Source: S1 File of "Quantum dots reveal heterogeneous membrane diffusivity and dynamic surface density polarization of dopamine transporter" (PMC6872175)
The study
The authors tag single dopamine transporter (DAT) proteins on the surface of living cultured cells with quantum dots and track their sideways motion in the plasma membrane, in several cell lines and with different DAT variants.

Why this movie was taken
It is part of the initial description of the tracking method. HEK-293 cells transiently expressing wildtype DAT were labelled with a biotinylated cocaine-analogue ligand (IDT444, 100 nM), then with a dilute solution of streptavidin quantum dots emitting at 605 nm (0.1 nM). Each white spot is quantum dot fluorescence, marking ligand-bound surface DAT; single dots blink, and some may be stuck to the glass. The cells themselves carry no other visible label. Single panel, spinning disk confocal, 60x objective, focused on the membrane at the cell-coverslip interface. Taken at 10 Hz for 1 minute; the printed clock runs from 00:00 to 00:59 (min:s). Scale bar 10 µm.

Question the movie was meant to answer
Where on the cell surface are the tagged transporters, and how does each one move over one minute?

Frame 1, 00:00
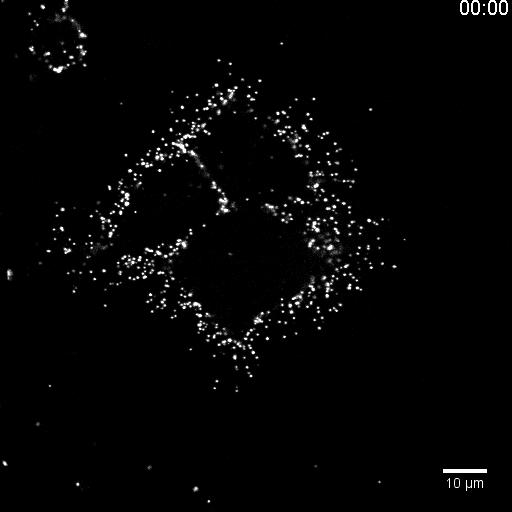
The dopamine transporter (DAT) is a twelve-helix membrane protein that, in neurons, uses the sodium gradient to carry released dopamine back into the cell. Here HEK-293 cells make it from a transfected gene. The biotinylated cocaine analogue binds DAT from outside, and cocaine-like ligands generally hold it outward-facing and block transport, so the movie tests the lateral mobility of ligand-occupied transporters, not uptake. The streptavidin dots cannot cross the membrane, so they initially mark surface DAT, and at this dilution only a small sample of it.

Several adjoining cells, probably three or more, carry hundreds of tagged transporters. These crowd the cell margins and scatter outward, some in short files pointing away from the cell, so they probably sit on spread edges or on slender, unlabelled processes. In other work on HEK-293 cells, DAT accumulates in filopodia, and a fluorescent cocaine analogue marks DAT there at least twice as densely as on flat membrane (PMC5511133). A dense, partly blurred row runs inward between two cells, as expected where apposed membranes stand nearly edge-on. The cell centres are almost empty. That need not mean they lack DAT: dots may penetrate poorly beneath the cells, or the focal plane may cut through cell interior there. A smaller ring marks another cell nearby, while isolated dots on bare glass are probably stuck nonspecifically; those that are firmly stuck offer a stationary reference.

One frame gives position only; whether each DAT diffuses, is confined or is immobile must come from its track.

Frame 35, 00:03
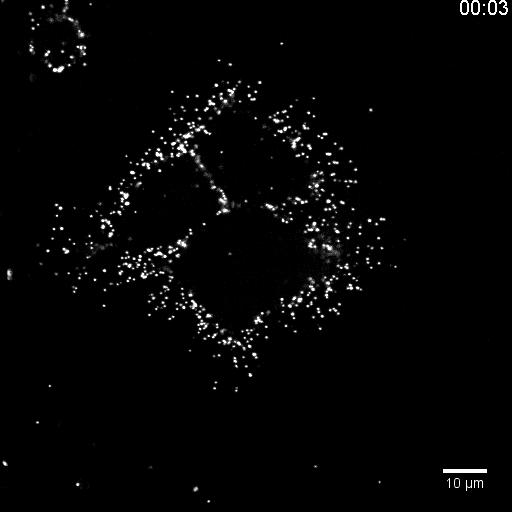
Within three seconds the tagged DATs have begun to slide along narrow lines, while the cells keep their outlines. Many mobile dots on the margins trace short, straight paths that point away from the cell; at the lower tip one moves about 0.9 µm outward along a file that already holds several others. Transporters diffusing on unlabelled filopodia or retraction fibres would move this way, since so thin a membrane leaves them only its length.

The steps are small. About one followed dot in ten ends more than 0.6 µm from its start, while roughly four in ten shift by less than 0.1 µm. Most isolated dots on the glass hold position, so stage drift cannot explain the movement. Transporters that stay put may be tethered or confined by the cortex, or their dots may touch the glass. Blinking and crowding make individual identities uncertain, so a vanished dot need not be an internalised transporter.

Along the cell-cell contact the bright points mostly keep their places and change brightness instead, consistent with movement up and down the apposed membranes or with blinking. The cell centres remain nearly empty, but steps this small could not fill them so quickly, so this does not settle why.

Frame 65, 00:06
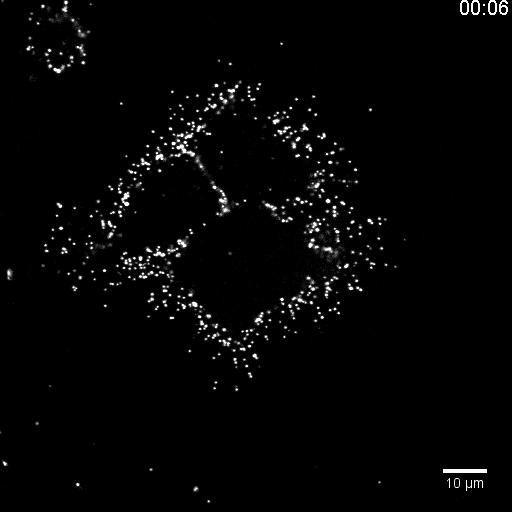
The tagged DATs keep exploring their own stretches of membrane without any net flow. Neighbouring dots along the margins change spacing again, mostly by well under a micrometre and often along the same outward-pointing lines, while the margins neither fill inward nor thin out. Random diffusion along thin processes predicts this, since inward and outward steps cancel. A minority scarcely move: several dots at the outermost tips hold their places from 00:03, so tethering, confinement or contact with the glass remains likely for these.

On the glass, isolated dots fade, vanish or appear without a cell to internalise them, which supports blinking as one cause of disappearance.

The middle of the cell-cell contact dims while both ends stay bright; transporters there may be moving up or down the upright membranes and out of focus, though blinking could do the same. Beneath the upper cell, one dot that brightened at about 00:02 stays as still as the dots on the glass and may be stuck there. If it lies on the basal side, that plane is visible, which would favour poor dot access over missed focus. Two fainter dots beneath the left cell dim from view.

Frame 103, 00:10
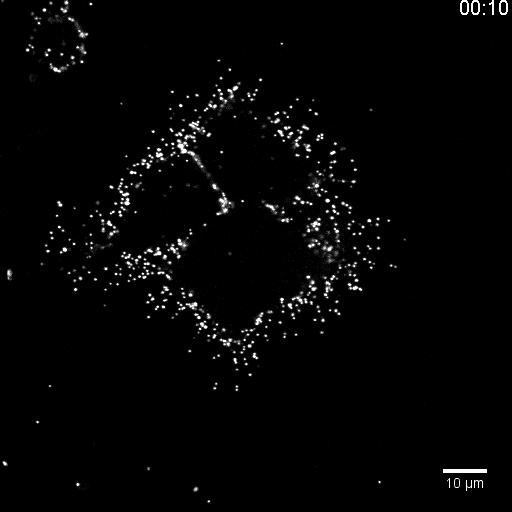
The tagged DATs continue to wander within their own stretches of membrane, with no net flow between regions. Chance groupings do not last: an arc of dots in the crowded right-hand margin breaks up into a blurred patch, and a small ring within the neighbouring cell loses its shape, as independent diffusion predicts. The patch as a whole keeps almost all its signal, so the blur suggests sloping or folded membrane that carries dots out of focus rather than loss. At the lower tip, one dot of a side-by-side pair of lines holds its place while its inner partner creeps about a quarter of a micrometre toward it, so even neighbours on one line differ in mobility.

The outer part of the cell-cell contact brightens by nearly half, while its middle stays dim. One bright point within the contact hardly shifts while the signal around it changes, so mobility probably varies even along one junction.

Several faint dots switch on beneath the left cell body between about 00:07 and 00:08 and remain. They lie micrometres from the margin and appear abruptly, so blinking on or entering focus is likelier than diffusion inward.

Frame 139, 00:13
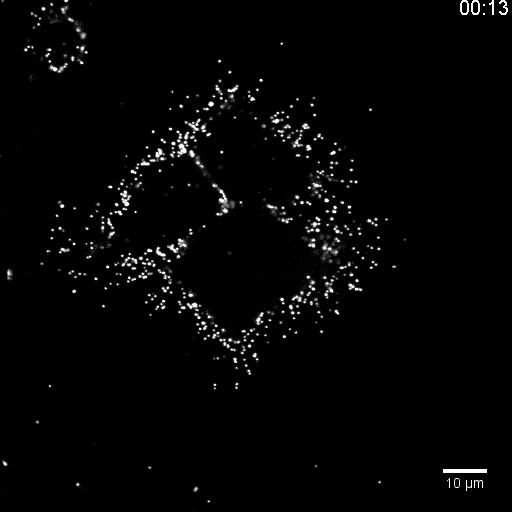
The tagged DATs are near a steady state: individual transporters keep moving while each membrane region keeps its share. Dots along the margins take up new spacings, mostly within about a micrometre, yet the blurred patch in the right margin stays where it formed. A patch that persists while its dots rearrange suggests a lasting feature of the membrane, probably a slope or fold, rather than a fixed cluster of transporters. At the lower tip, the creeping inner dot has halved its distance to its fixed partner, from about 1.6 µm at the start to 0.8 µm, without leaving their common line. This fits diffusion along a thin process and shows that the pair was never a single restrained unit.

The main cell-cell contact keeps its line and the places of its brightest points, while brightness shifts between them. Signal stays pooled at its inner end, and a short oblique row persists nearby at the edge of the large lower cell. These may mark where three cells meet, with membrane stacked through the focal depth. A lone dot between the two has crept more than a micrometre toward the pool since the start.

The faint dots beneath the cell bodies still barely move. Stable anchoring of DAT or adhesion of the dot to glass would both explain this; position alone cannot separate them.

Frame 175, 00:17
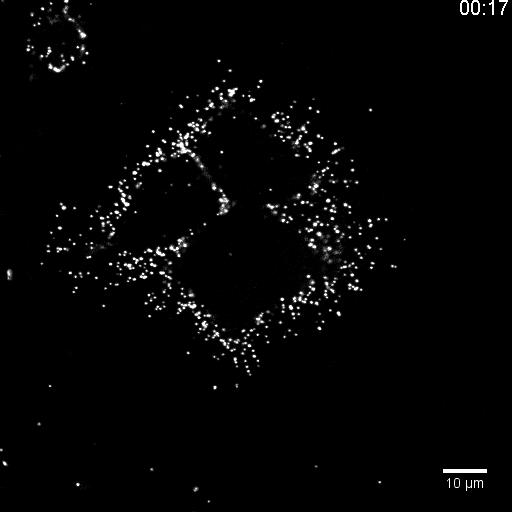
One tagged DAT now makes a clear journey while the regions as a whole stay near a steady state. The lone dot between the oblique row and the inner end of the main contact speeds up, covering about 1.7 µm in three seconds, and merges with the contact's bright pool; in all it has travelled more than 3 µm since the start along one shallow path. It probably followed a sparsely labelled junction between the upper and lower cells, so transporter can reach the pool by moving along contacts. At the lower tip, the creeping dot likewise reaches its fixed partner and the two merge into one spot.

Dots along the margins regroup again, while the cell outlines and blurred right-hand patch stay in place. The short oblique row beside the large lower cell loosens into separate dots, so its members probably are not locked into one assembly. Along the main contact, the outer half shifts between beads and a smooth band, while one bright point nearer the inner end hardly moves; dots moving up or down the junction would blur this way.

The dot beneath the upper cell still does not move, and those beneath the left cell shift by half a micrometre or less. On the glass, two dots shift by roughly half a micrometre while their neighbours stay put, so not every glass dot is a stationary reference; some are probably loosely attached.

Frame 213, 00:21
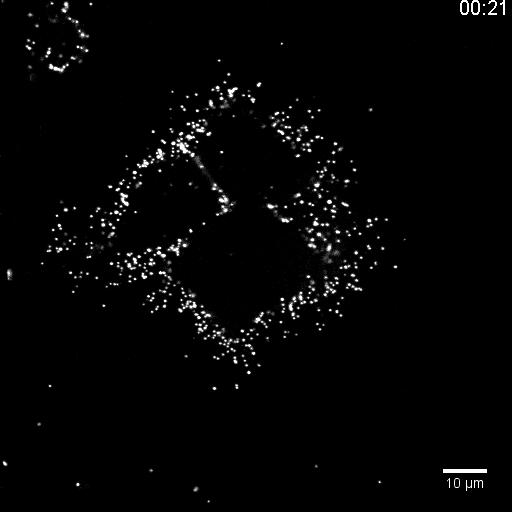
The tagged DATs keep diffusing locally within a stable membrane layout, and regions still show no net gain or loss. At the lower tip, files of dots pointing away from the cell change their spacing and gaps, but the dots stay on the same lines. The file is therefore not an assembly of bound transporters but probably a thin process on which separate transporters slide. The short oblique row at the edge of the large lower cell has drawn back into a line within about a second of loosening, and it then persists. Because the row re-forms in the same place, a membrane edge or contact probably confines where these transporters can wander without fixing them to one another.

The outer half of the main contact remains a smooth, dim band around a few sharp points, while its inner end stays brightly pooled, consistent with mobile and slower transporters sharing one junction.

One dot beneath the upper cell stays fixed, but the faint dots beneath the left cell fade or change. On the glass one dot disappears while another appears, so blinking remains a sufficient explanation for such losses.

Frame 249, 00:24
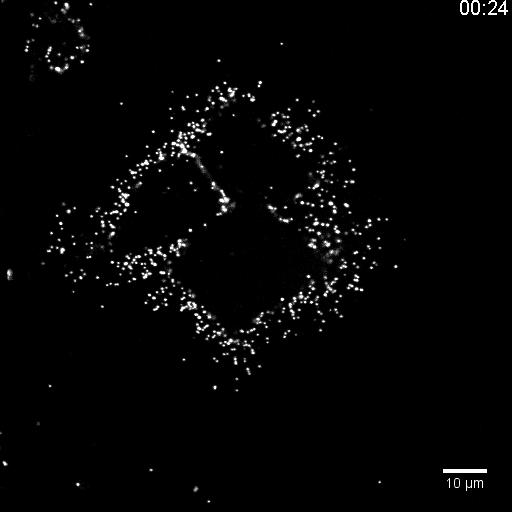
The tagged DATs continue local diffusion with no net redistribution, and two of them now reveal a track at the lower tip. On its longest line, a close pair at 00:21 opens steadily from about 00:22 to roughly 2.6 µm by 00:24. The inner dot slides toward the cell while the outer one slides away from it, and both can be followed through nearly every frame along the same straight axis. Two transporters moving apart at about a micrometre per second, with no sideways movement, are probably diffusing on one thin, unlabelled process such as a filopodium or retraction fibre; a dot blinking on would not open the gap gradually. The outer dot stops where the outermost dot on this line also lay at the start, perhaps the end of the process. The merged spot on the neighbouring line stays put.

Beneath the left cell, the faint dots that had dimmed are visible again within about a micrometre of their former places, which favours blinking over internalisation and shows slow, local wandering rather than fixation. The main contact keeps its smooth outer band and bright inner pool, and the oblique row still follows the same line, so membrane shape continues to outlast the arrangement of transporters within it.

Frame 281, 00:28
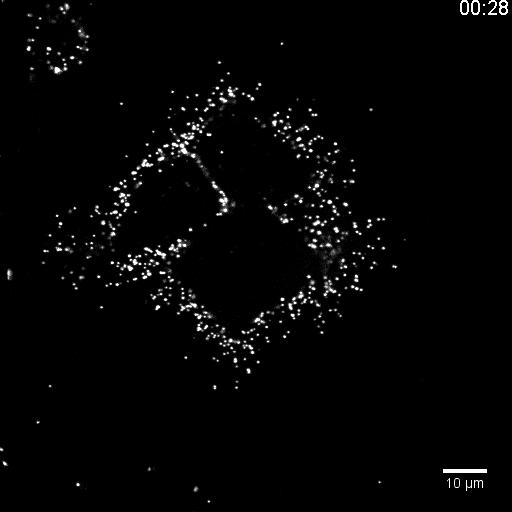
The tagged DATs keep diffusing locally without net redistribution, and the pair on the longest line at the lower tip begins to close again. Its dots draw from about 2.6 to 1.4 µm apart, staying on the same axis toward the cell. On the neighbouring line, the merged spot parts briefly into two dots about 0.8 µm apart near 00:26 and closes again, so it still holds one moving and one nearly fixed transporter. Separation and return on two parallel lines support thin processes that leave transporters only lengthwise movement.

In the blurred right-hand patch, several distinct dots give way to a faint haze that spreads toward the lower margin, while the patch loses almost none of its signal. The transporters there have probably moved along sloping membrane out of focus, or the membrane itself has shifted; rapid motion during exposure could add to the blur.

The dots beneath the left cell dim again, while the one beneath the upper cell stays fixed. Two dots on bare glass brighten in place, so this dimming alone is not evidence of uptake. The main contact and oblique row keep their lines.

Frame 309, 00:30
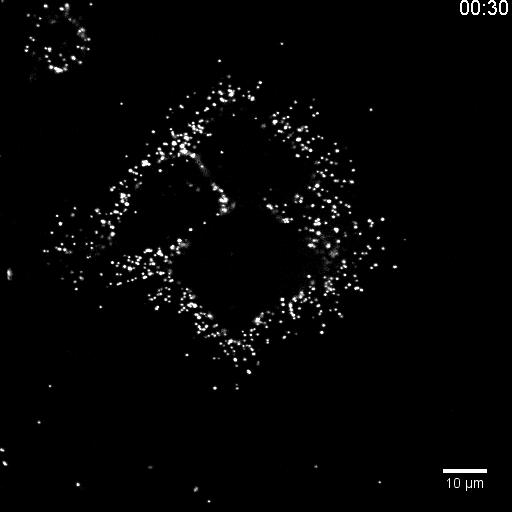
The tagged DATs keep diffusing locally with no net redistribution, and motion along the lower tip proves reversible. On its longest line the pair draws from about 1.4 to 0.8 µm apart, close to its spacing when the opening began near 00:22, while the spot on the neighbouring line holds its place. Coming apart and together along one axis fits transporters wandering back and forth on a thin process better than directed transport, though movement of the process itself could contribute.

In the right-hand patch, part of the haze resolves into distinct spots again, so that signal was not lost by uptake. Transporters returning into focus on sloping membrane would explain this. Faint dots beneath the left cell are again visible near their former places.

Two spots between the left and lower cells stay in line with the pooled inner end of the main contact and wander by less than about a micrometre. They probably lie along a second, sparsely labelled junction; the oblique row may mark a third.

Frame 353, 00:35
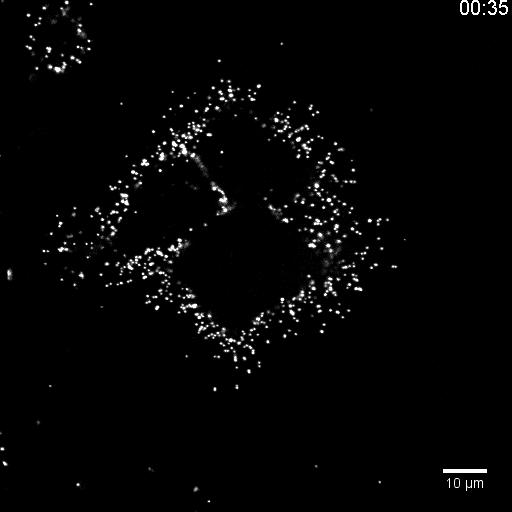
The tagged DATs still diffuse locally without net redistribution, and their slow pace now bears on the empty cell centres. Followed dots wander only about 0.6 µm (root mean square) in 10 s, and under 1 µm over half a minute, less than their short-term motion would give if they were free. Most are therefore confined, many of them to thin processes, and motion this limited could by itself keep the inner borders of the labelled margins sharp for 35 seconds. Poor access of dots beneath the cells thus remains possible; the labelled membrane may also climb out of focus there.

A short curved file on the lower right margin changes into scattered spots, so it was not a lasting assembly. In the outer main contact, a bead persists for several seconds before giving way to a smooth band, consistent with movement along the upright membranes or blinking. The oblique row blurs without leaving its line.

At the lower tip, the pair on the longest line stays within about a micrometre and ends merged. On the neighbouring line, from about 00:31, one dot slides nearly half a micrometre to the outer side of its former place. The dot beneath the upper cell remains fixed, and the two between the left and lower cells stay within a micrometre.

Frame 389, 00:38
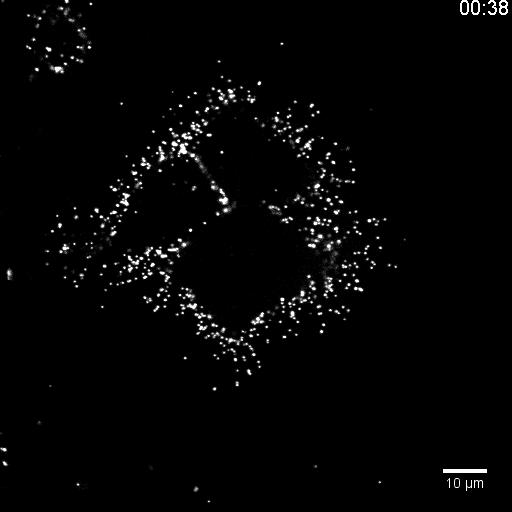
The tagged DATs keep diffusing locally without net redistribution, but the oblique row at the edge of the large lower cell now loosens its constraint. In about the last second its middle gathers into a small rounded patch with a dim centre, while two dots stay near the end facing the right margin. Transporters there probably explore a narrow, sloping strip or fold rather than a strict line; blinking and blur could also alter its shape.

The main contact keeps its course. Its outer half remains a smooth, dim band, and the bright beads near its inner end draw into a more compact spot, consistent with transporters moving along the junction or through the focal depth.

At the lower tip, the pair on the longest line separates to about 1.2 µm near 00:37 and has merged again by 00:38, another reversible excursion along one axis. One dot beneath the left cell brightens about a quarter of a micrometre from its former place, again favouring blinking or small focal changes over uptake. The dot beneath the upper cell remains fixed, the two between the left and lower cells stay within a micrometre, and the cell centres stay empty.

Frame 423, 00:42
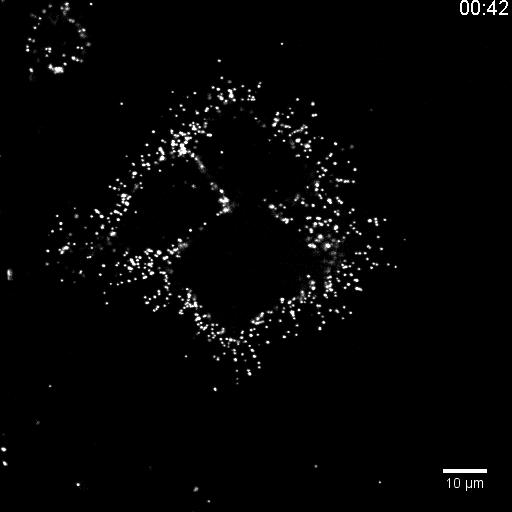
The tagged DATs keep diffusing locally without net redistribution, and the oblique row at the edge of the large lower cell recovers its line. The rounded patch of 00:38 opens over about two seconds into a short file of spots along the former axis. Repeated loosening and realignment supports a narrow strip or fold that limits where transporters wander without binding them together.

In the main contact, the compact inner spot loosens into a more diffuse pool, while the outer half stays a smooth, dim band with a brighter stretch. Its path does not change, as expected if transporters move within fixed apposed membranes and through the focal depth.

At the lower tip, the merged pair on the longest line parts again to about 1.1 µm, with the inner dot sliding toward the cell, and both dots dim. Because they keep moving on the same axis, blinking or a small focal change is likelier than loss. Dots beneath the left cell also dim, whereas the one beneath the upper cell stays fixed and those between the left and lower cells stay within a micrometre, so mobile and restrained transporters still coexist.

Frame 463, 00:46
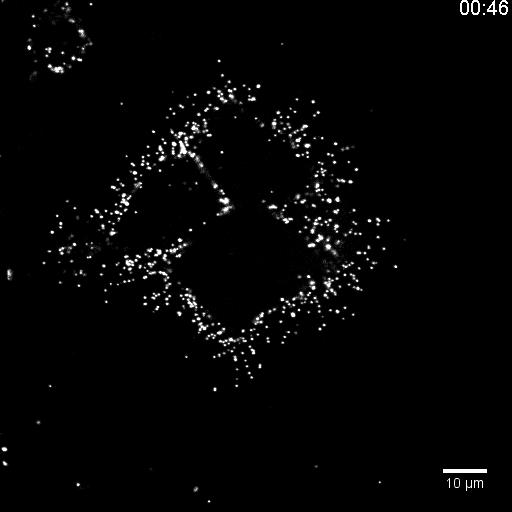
The tagged DATs keep diffusing locally without net redistribution, and the lower tip again shows motion along lines. On the longest line the outer dot is bright again and the inner one still dim, now about 1.6 µm apart on their old axis, so the dimming was not loss. Beside it, several dots spread into two short files pointing away from the cell. These lie on the lines along which dots there have moved before, which supports thin, unlabelled processes, probably filopodia or retraction fibres, that channel transporters lengthwise.

In the main contact, the outer half brightens and gains distinct beads, but a dim gap still separates it from the beads leading to the bright inner pool. Transporters moving within the apposed membranes or entering focus would explain the brightening.

The haze below the right-hand patch thins while nearby spots sharpen, and blurred signal at the outer part of the left–lower junction resolves into dots, as expected on sloping membrane. The oblique row keeps its course. The dot beneath the upper cell still does not move, and those between the left and lower cells stay within a micrometre.

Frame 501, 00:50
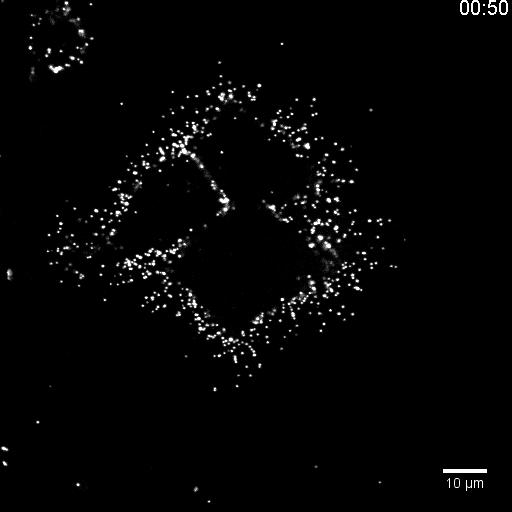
The tagged DATs keep diffusing locally without net redistribution, and the lower tip again behaves like a set of tracks. On the longest line the pair widens from about 1.6 to 2.5 µm, almost entirely because the inner dot slides toward the cell while the outer one wanders and comes back to its starting place. On the neighbouring lines the two short files thin to a few scattered dots, but those that remain stay on the same lines, while a curved string forms nearer the cell. Independent diffusion of transporters on narrow processes predicts both: files thin and refill while their lines persist.

The main contact keeps its line, its inner half beading up to the bright pool and its middle still faint, as mobile transporters sharing one junction would produce. The oblique row smears into a smooth streak on its old course, and haze returns below the right-hand patch, consistent with exchange through the focal depth on sloping membrane. On the glass, two dots brighten and one dims in place, so blinking continues. The dot beneath the upper cell remains fixed, and those between the left and lower cells stay within a micrometre.

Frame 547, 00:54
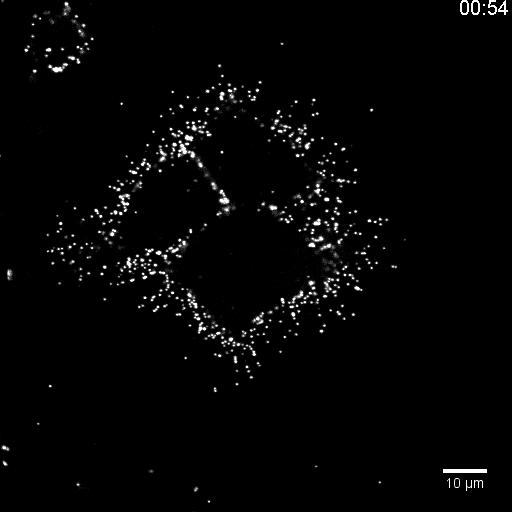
The tagged DATs keep diffusing locally without net redistribution, and those at the lower tip move both ways along their lines. On the longest line the inner dot slides another micrometre toward the cell. The outer dot first runs out to the end of the line near 00:52, opening the gap to about 3.6 µm, and then turns back, leaving them about 3 µm apart. A brighter spot nearer the cell lies on the same axis, and a file of three dots re-forms on the next line, also pointing away from the cell. A turn at the same outer limit that the outer dot reached before suggests that the process ends there and reflects diffusing transporters.

In the main contact, a bead appears in the usually dim middle at about 00:51, making the line nearly continuous for a few seconds; the inner pool stays bright. The oblique row's streak breaks into separate spots on its old course, and the haze below the right-hand patch resolves into faint blurred dots, as expected of mobile transporters on narrow or sloping membrane. The dot beneath the upper cell stays fixed and those between the left and lower cells stay within a micrometre, so unequal mobility persists, while dots on bare glass still brighten and dim in place.

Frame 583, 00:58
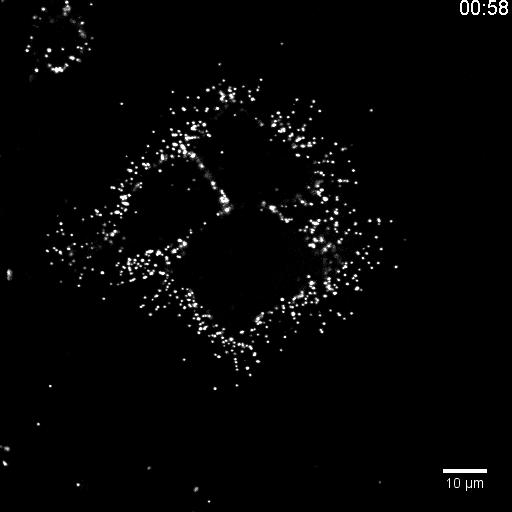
The tagged DATs end the minute as they began it, moving locally within a membrane layout that has gained and lost nothing visible. At the lower tip, the pair on the longest line widens from about 3 to 3.6 µm, its two dots each shifting by about 0.3 µm in opposite directions. Another dot on the same line slides outward by about a micrometre to meet the inner one, so a close file of three now points away from the cell. One transporter moving out as another has come in shows independent, two-way diffusion on one thin process rather than a shared flow, though dots that meet there cannot be told apart with certainty.

The oblique row again draws into a continuous line, and the right-hand patch returns to haze. In the main contact, the bead in the middle shows again for about two seconds and then blurs; the inner pool stays bright.

The dot beneath the upper cell has not moved, and those between the left and lower cells have stayed within about a micrometre, so mobile and restrained transporters coexist. Whether the latter are anchored by the cell or stuck to glass remains open. A glass dot shifting by nearly a micrometre again shows that motion alone does not prove membrane diffusion.

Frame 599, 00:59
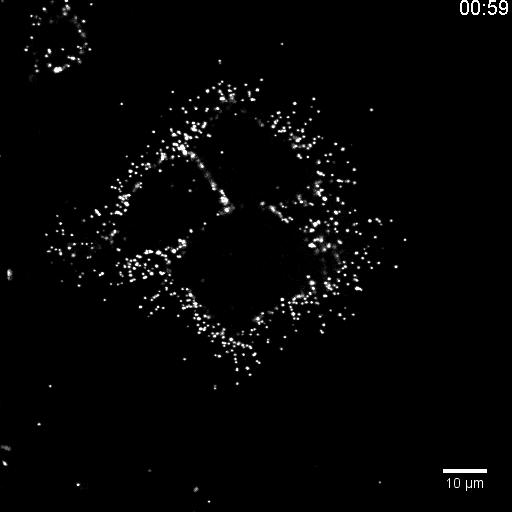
The tagged DATs make only small local moves in this last second or so, and no region gains or loses transporters. Half of the followed dots shift by less than about 0.1 µm, and only one in ten by more than 0.4 µm, a slow pace that fits transporters confined by thin processes, tethers or both. At the lower tip, the close file of three loosens and the gap to the outer dot shrinks slightly, from 3.6 to about 3.2 µm on the same axis. This fits back-and-forth wandering along a thin process better than steady outward transport.

The main contact and oblique row keep their courses, the dot beneath the upper cell stays fixed, and those between the left and lower cells stay within a micrometre. Over the minute, then, surface DAT appears mostly mobile but confined, often to outward-pointing lines, with a nearly immobile minority. One glass dot shifts by roughly half a micrometre while another at the tip dims in place, so only full tracks can separate diffusion, confinement, blinking and loose attachment.

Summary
The dopamine transporter (DAT) is a plasma-membrane protein that normally recovers released dopamine. Here, transfected HEK-293 cells display it at their surface, and a cocaine-analogue ligand links a small sample of DAT to quantum dots. Such ligands generally block transport, so the movie reports membrane movement, not uptake.

From 00:00 to 00:59, tagged DAT stays on the cell margins and cell-cell contacts, leaving the cell centres nearly empty. All around the margins, mobile transporters slide back and forth along straight lines, many of which point away from the cell. These lines are probably filopodia or retraction fibres, which carry no label of their own. Movement is slow, about 0.4 µm (root mean square) in 3 s and 0.6 µm in 10 s, with no net inward or outward flow. At the lower tip, two dots on one line part from about 00:22 to 00:24 and close by 00:30. From about 00:40 the inner one works its way toward the cell, while the outer one repeatedly turns back near one outer limit. Between 00:00 and 00:17 another dot travels more than 3 µm along a probable junction and joins the inner end of the main contact. That contact, the oblique row and the right-hand patch outlast their internal changes. Blinking and focal changes complicate individual dots.

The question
The movie largely answers where tagged DAT is found: along outward-pointing lines at the margins, along contacts, and rarely beneath the cell bodies. This is not necessarily the distribution of all DAT, since labelling access and focus may shape it. It answers partly how each one moves. Many dots can be followed for seconds to the full minute, and mobile ones typically spread about four times farther along their path than across it, where free diffusion would give about twice. Their apparent diffusion coefficient is near 0.02 µm²/s, and displacement grows more slowly with time than free diffusion would, so most are confined. Of dots followed for half a minute or more, about half wander widely and about one in eight is as still as dots stuck to glass, including the one beneath the upper cell. The two between the left and lower cells are confined within about a micrometre. Crowding and blinking break other identities, favouring slow dots in these numbers, and a few glass dots also shift.

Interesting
1. Surface DAT moves along thin, outward-pointing processes. In other work on HEK-293 cells, DAT accumulates in filopodia (PMC5511133), and one-dimensional tracks here fit that. Confidence is high for line-confined motion and moderate for the identity of the processes. A membrane or actin label imaged alongside the dots, with tests for directional bias, would help decide.

2. The cell centres stay empty for a minute. Slow, confined diffusion alone could keep the borders sharp. Dots may not enter beneath the cells, the membrane may leave the focal plane, or ligand-bound DAT may favour processes: a fluorescent cocaine analogue marks DAT at least twice as densely in filopodia as on flat membrane (PMC5511133). In another movie of this study, D2 receptors tagged in the same two steps do cover HEK cell bodies, so dots can reach that membrane, though the focal plane may differ. The cause is uncertain. Z-stacks with a membrane dye, and a small dye on the ligand in place of the dot, would separate these.

3. Nearly immobile dots coexist with mobile ones, even on neighbouring stretches of margin and along the main contact. Some DAT may be tethered by the cortex, or its dots may touch glass or both apposed membranes. Confidence is high for unequal mobility and low for tethering. Tracking on the upper membrane, with untransfected cells, monovalent dots and actin disruption, could test this.

